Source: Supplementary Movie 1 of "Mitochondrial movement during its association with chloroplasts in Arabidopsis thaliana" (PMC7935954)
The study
The authors film mitochondria in mesophyll cells of A. thaliana by confocal laser-scanning microscopy, track them one by one, and measure distance, speed and change of angle. Other movies test drugs against actin filaments or microtubules, and fixed cells.

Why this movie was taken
It is part of the basic description of mitochondria in a living cell. It shows one protoplast (a cell without its wall) isolated from the leaf mesophyll of transgenic plants. No drug is named for this movie; whether the solvent used as drug control (0.1% DMSO) was present is not stated. Green is Citrine, a yellow fluorescent protein carrying a mitochondrial targeting sequence, so it marks mitochondria. Magenta is chlorophyll autofluorescence, which marks chloroplasts. Single panel, no tracks drawn. The pinhole was opened wider than usual to follow mitochondria in deeper areas. One frame every 250 ms, 120 frames, from 0.00 to 29.75 s; the clock at top right is in seconds. Scale bar 10 µm.

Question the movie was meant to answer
How do individual mitochondria in the cell behave over about 30 s?

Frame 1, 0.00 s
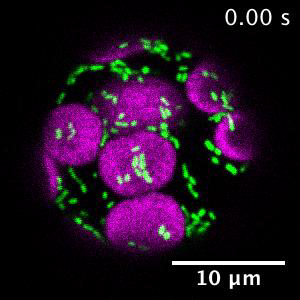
This is a living leaf mesophyll protoplast, about 19 µm across, whose energy organelles share a thin layer of cytoplasm. In such cells a large vacuole normally presses the cytoplasm against the plasma membrane; here it is unlabelled, so the dark gaps may be vacuole or unmarked cytoplasm. The chloroplasts, seen by chlorophyll autofluorescence, are 5–7 µm bodies that take up much of the room. Matrix-targeted Citrine shows the mitochondria as many separate dots and short rods, mostly about 1 µm long, rather than one fused network, which is typical of plant cells.

Mitochondria line the cell edge, fill the crevices between chloroplasts and gather in small clusters. Those overlying chloroplasts most likely lie above or below them, since the open pinhole merges depths. Closeness to chloroplasts would suit metabolite exchange, for example in photorespiration, but crowding alone could also produce it.

In other plant cells, myosin XI motors pull mitochondria along actin filaments, while untethered ones jiggle by thermal motion or drift with the streaming cytoplasm. Chains of rods, as at the cell edge, could follow a strand or simply a narrow channel. One frame cannot reveal motion; the film asks whether neighbours move together or each mitochondrion runs, pauses and turns independently.

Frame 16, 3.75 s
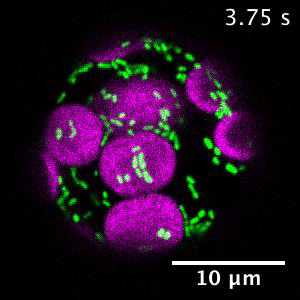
The mitochondria behave independently: most only jiggle in place, while a few travel. The clearest traveller is a rod that leaves the chain beside the central chloroplast and follows its edge toward the cluster above, covering roughly 2.5 µm at about 0.7 µm/s. It holds its direction throughout while its former chain-mates stay almost still, so local bulk flow is an unlikely cause. Myosin pulling it along actin is the likely explanation, though neither is labelled here.

The mitochondria overlying the central chloroplast keep their arrangement, and the chloroplasts barely shift. These mitochondria are probably tethered or wedged between chloroplast and cell membrane. Elsewhere, a clump at the upper cell edge spreads into separate dots, and a rod overlying one of the two outer chloroplasts joins the cluster at their junction. Rods missing from the lower edge, and one newly visible over the upper chloroplast, may have changed depth, so their paths are uncertain.

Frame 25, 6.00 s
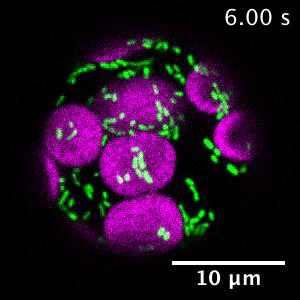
Mitochondria change shape and company as well as position. Above the upper chloroplast, a crowded clump opens by 5.00 s, leaving a thin Citrine-filled tubule beside short rods. The tubule, about 2.5 µm long and still there at 6.00 s, is thinner and dimmer than its neighbours. It is probably one mitochondrion drawn out while its other end is held, either by a motor or by the endoplasmic reticulum, whose shifting tubules stretch mitochondria in other Arabidopsis cells [PMC4585081]. A folded mitochondrion coming free or turning into focus would look similar. Neither fusion nor fission can be established here.

Near the right-hand chloroplasts, one mitochondrion creeps inward from the edge, then covers about 0.5 µm in the last half second to join a small, nearly stationary group. Such a slow-then-fast path fits intermittent motor engagement. The cluster that received the earlier traveller loosens into a short row, so these gatherings are temporary.

Beside the bottom chloroplast, a dim rod slides about 1.3 µm along its own length and fades, probably running out of focus. A rod near its starting point thickens at the end, probably as a second mitochondrion rises into focus over it. Mitochondria overlying the central chloroplast still hold their places, supporting tethering or confinement.

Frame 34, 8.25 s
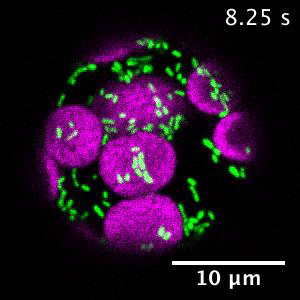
Above the upper chloroplast, mitochondria advance toward the thin tubule while its far tip stays put. The rod at the tubule's base rests until about 6.75 s, then covers about 0.9 µm, fastest near 1 µm/s around 7.00 s and slower afterwards, and the exposed thin stretch shortens. If rod and tubule are one mitochondrion, its body is catching up with an anchored tip, by elastic recoil or motor pulling; a separate rod gliding along the same track would look alike. The mitochondrion behind follows and ends as a rounded clump, opening a gap from the chain at the cell edge. That chain stays still, so the movement is local, as expected of transport along a strand, though actin is unlabelled.

Between the left and bottom chloroplasts, a stout rod slides out from over a resting neighbour and runs toward the bottom chloroplast, almost 2 µm in all. It peaks near 1.3 µm/s around 7.00 s and stops by 8.00 s, with its long axis along the path. It takes nearly the same line as the dim rod before it, so successive mitochondria probably share one strand.

Between the upper and central chloroplasts, the row breaks into shorter, rounder bodies, probably by turning end-on or changing depth; fission is not shown. The mitochondria over the central chloroplast still hold position.

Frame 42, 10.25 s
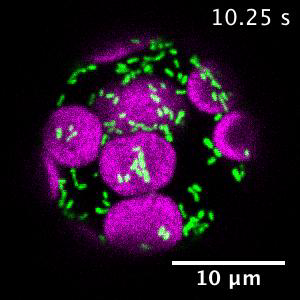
The thin tubule above the upper chloroplast lengthens again: its far tip advances about 1 µm by 9.00 s, faster than 1 µm/s, while the rod at its base hardly moves. My earlier idea of an anchored tip therefore holds only for the previous interval. From 9.50 s Citrine thickens along the far part, and by 10.00 s a gap separates this part from the rod. The likely cause is a motor pulling the leading end, with matrix following. The gap could mean fission, a neck too thin to detect, or two mitochondria that were always separate.

Nearby, a small mitochondrion overlying the upper chloroplast travels about 1 µm past nearly stationary neighbours, again arguing against bulk flow. In the crevice below, scattered bodies line up into an end-to-end chain, along a strand or simply within the narrow space. The group over the central chloroplast shifts slightly, closing at its top without dispersing, so its confinement is loose rather than rigid.

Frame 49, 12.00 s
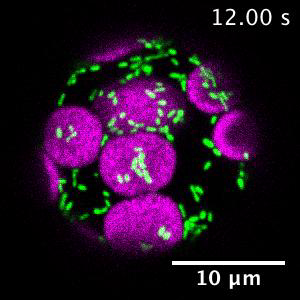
Mitochondria are being exchanged between groups while most of the population stays put. In the crevice above the central chloroplast, one member apparently breaks from the end-to-end chain between 11.00 and 11.50 s, turns across it and shifts about 0.5 µm over the upper chloroplast; arrival from another depth is the alternative. Meanwhile the middle body of the small arch over that chloroplast leaves its two steady neighbours and moves about 0.7 µm the same way, away from the crevice, reaching about 1 µm/s near 11.50 s. The two movers and one arch member now form a loose line of three. If the first body did leave the chain, the crevice does not fully confine its occupants, and both could be entering one actin strand that crosses the crevice.

Beside the upper right chloroplast, a lone rod rotates from crosswise to lengthwise after 10.75 s and abuts a nearby pair, forming a branched cluster. Contact alone does not show fusion. The thin tubule's far portion remains drawn out, about 2 µm long, consistent with continued tension. The group over the central chloroplast barely moves, so tethering or confinement there persists.

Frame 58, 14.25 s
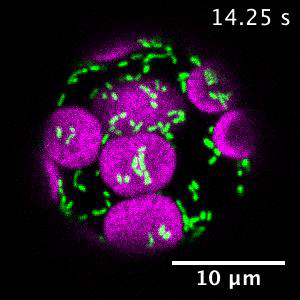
Several mitochondria now move as a file, so transport here is not always solitary. Over the upper chloroplast, three successive bodies shift together, 0.5–1 µm away from the crevice over 2.25 s. A fourth, lined up behind them, drops back to the crevice, so the file splits and a gap opens. Beside its leading end, a small pair separates without joining the advance. Motion in one direction confined to a narrow line fits mitochondria sharing an actin strand, or a strand itself sliding. A thin local stream remains possible, but broad flow is unlikely.

Beside the lower of the two right-hand chloroplasts, a lone rod that had crept about 0.8 µm away from a resting pair over the previous three seconds snaps back about 0.5 µm toward it by 12.50 s, then rests just short of contact. A slow departure and quick return fit an elastic link, perhaps to the pair or to the chloroplast, stretched and then released; a brief motor pull remains possible.

Over the central chloroplast, the group opens slightly into a loop but stays put, again indicating loose confinement.

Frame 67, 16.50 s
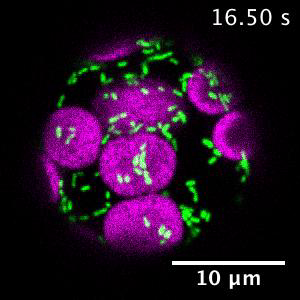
Mitochondria now travel in opposite directions over the same chloroplast. The file over the upper chloroplast breaks up: its two leading members run on about 2 µm to a group at the chloroplast's outer border and dim, probably sinking out of focus. The third lags, nearly stops from 15.50 to 16.00 s, then covers about 0.5 µm in half a second. Just beside them, a small pair heads the other way. It parts by 15.75 s, and one member continues toward the upper right chloroplast, about 1.5 µm in all. A shared thin stream or one sliding strand cannot explain both paths; separate actin tracks with motors engaging independently can.

Over the bottom chloroplast, a rod runs about 1.4 µm, then stops near 15.75 s beside a motionless pair. The drawn-out tubule near the upper edge becomes a stouter, evenly Citrine-filled rod, consistent with tension easing, though refocusing could contribute. Mitochondria over the central and left chloroplasts barely move.

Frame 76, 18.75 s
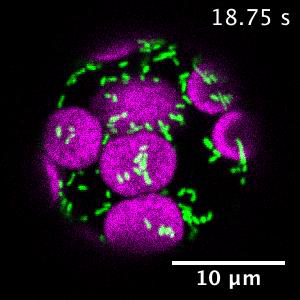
Mitochondria keep switching from rest to travel, and a long one now pushes out over a chloroplast. At the lower right-hand chloroplast, a Citrine-filled body extends by about 18.00 s into a tapered process some 2.5 µm long, its leading end advancing over the chloroplast while its base hardly moves. Either a motor pulls one end of a held mitochondrion, or a long rod is sliding out from under the bodies crowded at its base; growing only at the leading end does not separate the two.

Beside the bottom chloroplast, a short chain bends progressively into a hook: one end swings about 1.2 µm while the other stays, as if anchored at one side.

Over the upper chloroplast, the lagging file member and a neighbour move together to the outer border, about 1 µm at 0.4–0.5 µm/s. Another body creeps the other way, reaching the branched cluster beside the upper right chloroplast. Paired movement may reflect a shared strand; the opposite path still argues against general streaming. Over the central chloroplast, one end member separates, but the group stays.

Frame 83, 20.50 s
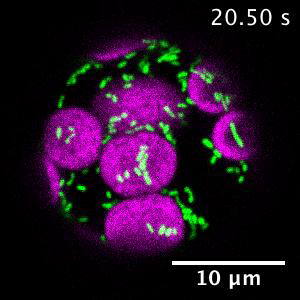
The elongated mitochondrion over the lower right-hand chloroplast now travels as a whole. Its tip runs about 1.2 µm between 19.00 and 20.00 s, while a gap opens behind it, then slows almost to rest. It ends as an evenly Citrine-filled rod about 2.5 µm long, as long as the process seen before, with several short bodies left behind. This favours a rod that slid out from among neighbours over one stretched from a held base; fission is possible but not shown. Transport aligned with the rod's long axis fits a motor pulling along actin, still inferred.

At the right border of the upper chloroplast, a close pair parts by 20.00 s. One member moves nearly 1 µm inward over the chloroplast, while the other stays near the border and dims.

Beside the bottom chloroplast, the arched chain breaks by 19.00 s, so such chains need not be continuous mitochondria. One body moves about 0.7 µm into the crevice between the bottom and central chloroplasts, while the other stays behind as a curved rod. A thin Citrine-filled process also advances about 0.8 µm along the bottom chloroplast's edge toward that crevice. Mitochondria over the central and left chloroplasts remain in place.

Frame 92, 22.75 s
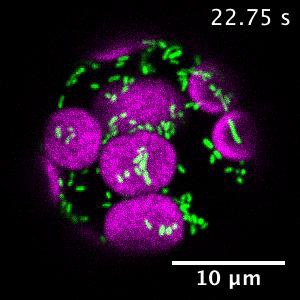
A mitochondrion now makes one of the film's fastest runs, then stops. The body that broke from the arch turns lengthwise in the crevice between the central and bottom chloroplasts and follows the central chloroplast's free edge for about 2 µm. It reaches about 2.5 µm/s between 21.25 and 21.75 s, slows below 1 µm/s from 22.00 s, and barely moves by 22.75 s. Mitochondria overlying that chloroplast hold still, so myosin-driven movement along actin followed by release or tethering is the likely cause; a brief stream confined to the edge is less likely. The sharp turn before the run would fit a switch to another strand.

Farther along this edge, the straggling chain gathers into a rounded cluster, its trailing member drawing back roughly 0.6 µm. Beside the bottom chloroplast, the curved rod left by the arch bends into a hook and then a near-closed loop. One held end and one moving end could bend it, though two abutting mitochondria would look similar. Near the upper left edge, a close pair separates in opposite directions. The long rod at the lower right-hand chloroplast only creeps, confirming that its run has ended.

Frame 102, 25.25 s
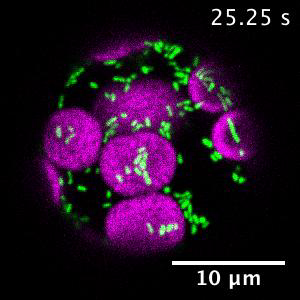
The earlier fast runner sets off again, so its stop was a pause. It creeps until 24.00 s, then continues the same way along the central chloroplast's free edge, covering about 0.7 µm at roughly 0.5 µm/s. Resuming in the same direction suggests it stayed on its track, probably actin with myosin re-engaging, though drift in a narrow channel could add to this slow phase.

From the right border of the upper chloroplast, a mitochondrion turns and crosses about 0.9 µm, mostly between 23.50 and 24.50 s, to join the cluster beside the upper right chloroplast. Meanwhile a thin rod slips out of the cluster at the junction of the central and upper chloroplasts and slides about 1 µm lengthwise into the vacated place. Clusters thus both receive and release mitochondria, and different individuals pass through the same spot. Below the lower right-hand chloroplast, loose bodies gather by 24.00 s while one moves oppositely, onto the chloroplast; a single local stream would not do both.

The near-closed loop beside the bottom chloroplast opens into separate bodies, favouring abutting mitochondria over one bent rod. The group over the central chloroplast holds.

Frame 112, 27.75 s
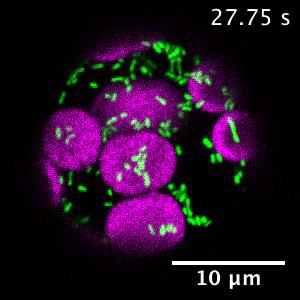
Mitochondria leave the same border in opposite directions, and some groups gather while others loosen. The rod that took the vacated place at the upper chloroplast's right border turns and moves about 1.1 µm inward at an uneven 0.3–0.8 µm/s, whereas its predecessor there went outward. Beside it, a short body apparently leaves the group above, covers some 1.5 µm, mostly after 26.00 s, and joins the cluster that the predecessor had reached. Independent motors on separate actin tracks still fit best.

By 27.75 s two thin rods lie parallel, bridging that group and the upper-edge clump. They may be aligned or stretched along strands, though changing depth could also reveal them. Below, the mitochondrion that moved onto the lower right-hand chloroplast returns about 0.9 µm to its border, a reversal that fits switching between tracks or recoil from a tether. The former fast runner creeps onward at only 0.3 µm/s, while the group over the central chloroplast stays confined.

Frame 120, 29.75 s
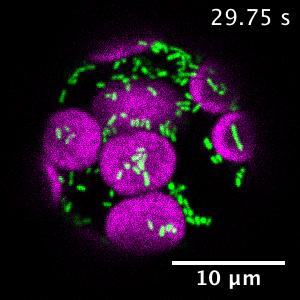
The fast runner's journey ends beside a group, giving a full sequence of run, pause, resumption and arrival. It speeds up again after 28.00 s, peaking near 1.5 µm/s and holding about 1 µm/s until 29.00 s, covers some 1.3 µm altogether, and comes to lie against the cluster at the junction of the central and upper chloroplasts. That fits myosin repeatedly engaging one actin track, still inferred; whether the group captures it cannot be told from one last second. In the crevice nearby, jumbled bodies pivot into a side-by-side row of four by 29.00 s.

The group overlying the upper right chloroplast disperses: one rod slides about 0.5 µm off over its border, while the others string out farther inward. The cluster beside that chloroplast keeps its members, though one rod at the border pivots outward. The two parallel rods separate, and one apparently turns and leaves as a short rod, so their bridge was transient. The rod over the upper chloroplast moves another 1.1 µm inward.

Mitochondria over the central and left chloroplasts still stay put. Over 30 s, then, individuals alternate between confinement and short directed runs, regrouping without cell-wide streaming.

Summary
This leaf protoplast keeps its mitochondria as many separate dots and short rods around and over large, nearly stationary chloroplasts. At any moment most mitochondria jiggle or creep, and a few make directed runs. By 3.75 s one had travelled about 2.5 µm past nearly still neighbours. Around 14.25 s three moved as a file, and by 16.50 s others crossed the same chloroplast in the opposite direction. One mitochondrion broke from an arched chain by 19.00 s, entered a crevice between chloroplasts, ran at about 2.5 µm/s at 21.25–21.75 s, paused, resumed the same way and came to lie against a cluster near the end. Groups formed and dispersed throughout; a thin tubule appeared at 5.00–14.25 s, and a long rod slid out over a chloroplast after 18.00 s. The groups over the central and left chloroplasts stayed in place from 0.00 to 29.75 s, though the central one slowly rearranged. Actin and myosin XI would explain the runs: in other plant leaves mitochondria average about 0.6–1.5 µm/s and slow when myosin XI is inhibited, although they may be carried indirectly [PMC4591342]. Tethering or crowding would explain the rest. None of these was labelled.

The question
Individual mitochondria behave independently and unevenly. Many wiggle within a small area for the whole 30 s, while others alternate between rest and short runs of roughly 0.5–2.5 µm, usually at 0.4–1 µm/s with brief faster bursts, with turns and occasional reversals. Neighbours sometimes move together, but no cell-wide stream carries them. The movie answers the question clearly in kind, but only partly in numbers: depth is merged, and crowded mitochondria can lose their identity. The best evidence is 0.00–3.75 s (traveller among resting neighbours), 14.25–16.50 s (opposite directions), 18.75–29.75 s (departure, run, pause, resumption, arrival), and 0.00 against 29.75 s (lasting groups). This movie does not test the mechanism. In the paper's cytochalasin movie, also 30 s long, the mitochondrial pattern at the end still largely matches the start (correlation about 0.83, against 0.25 here), which supports runs that need actin filaments; that is one cell each.

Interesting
First, mitochondria over the central and left chloroplasts stay put while those over the upper chloroplast travel. They may be tethered, perhaps favouring metabolite exchange, or merely wedged. The difference is clear; its cause is uncertain. Fast z-stacks, a contact-site reporter, and gentle displacement with optical tweezers could separate these.

Second, a thin Citrine-filled tubule lengthens, shortens and later becomes a stouter rod (5.00–16.50 s). Opposed pulling and anchoring could shape mitochondria, and perhaps precede fission; in other Arabidopsis cells the endoplasmic reticulum does such stretching [PMC4585081]. I am moderately sure of the shape change, less of tension. Imaging an outer-membrane marker with labelled actin and endoplasmic reticulum, then depolymerising actin, would test this.

Third, mitochondria repeatedly meet and part, and several runs begin or end at groups. These contacts could permit brief content exchange, or groups could mark actin crossings that capture and release mitochondria. Meetings are well supported, exchange is not shown, and capture is speculative. Photoconverting single mitochondria would test exchange; mapping stops against labelled actin would test capture.

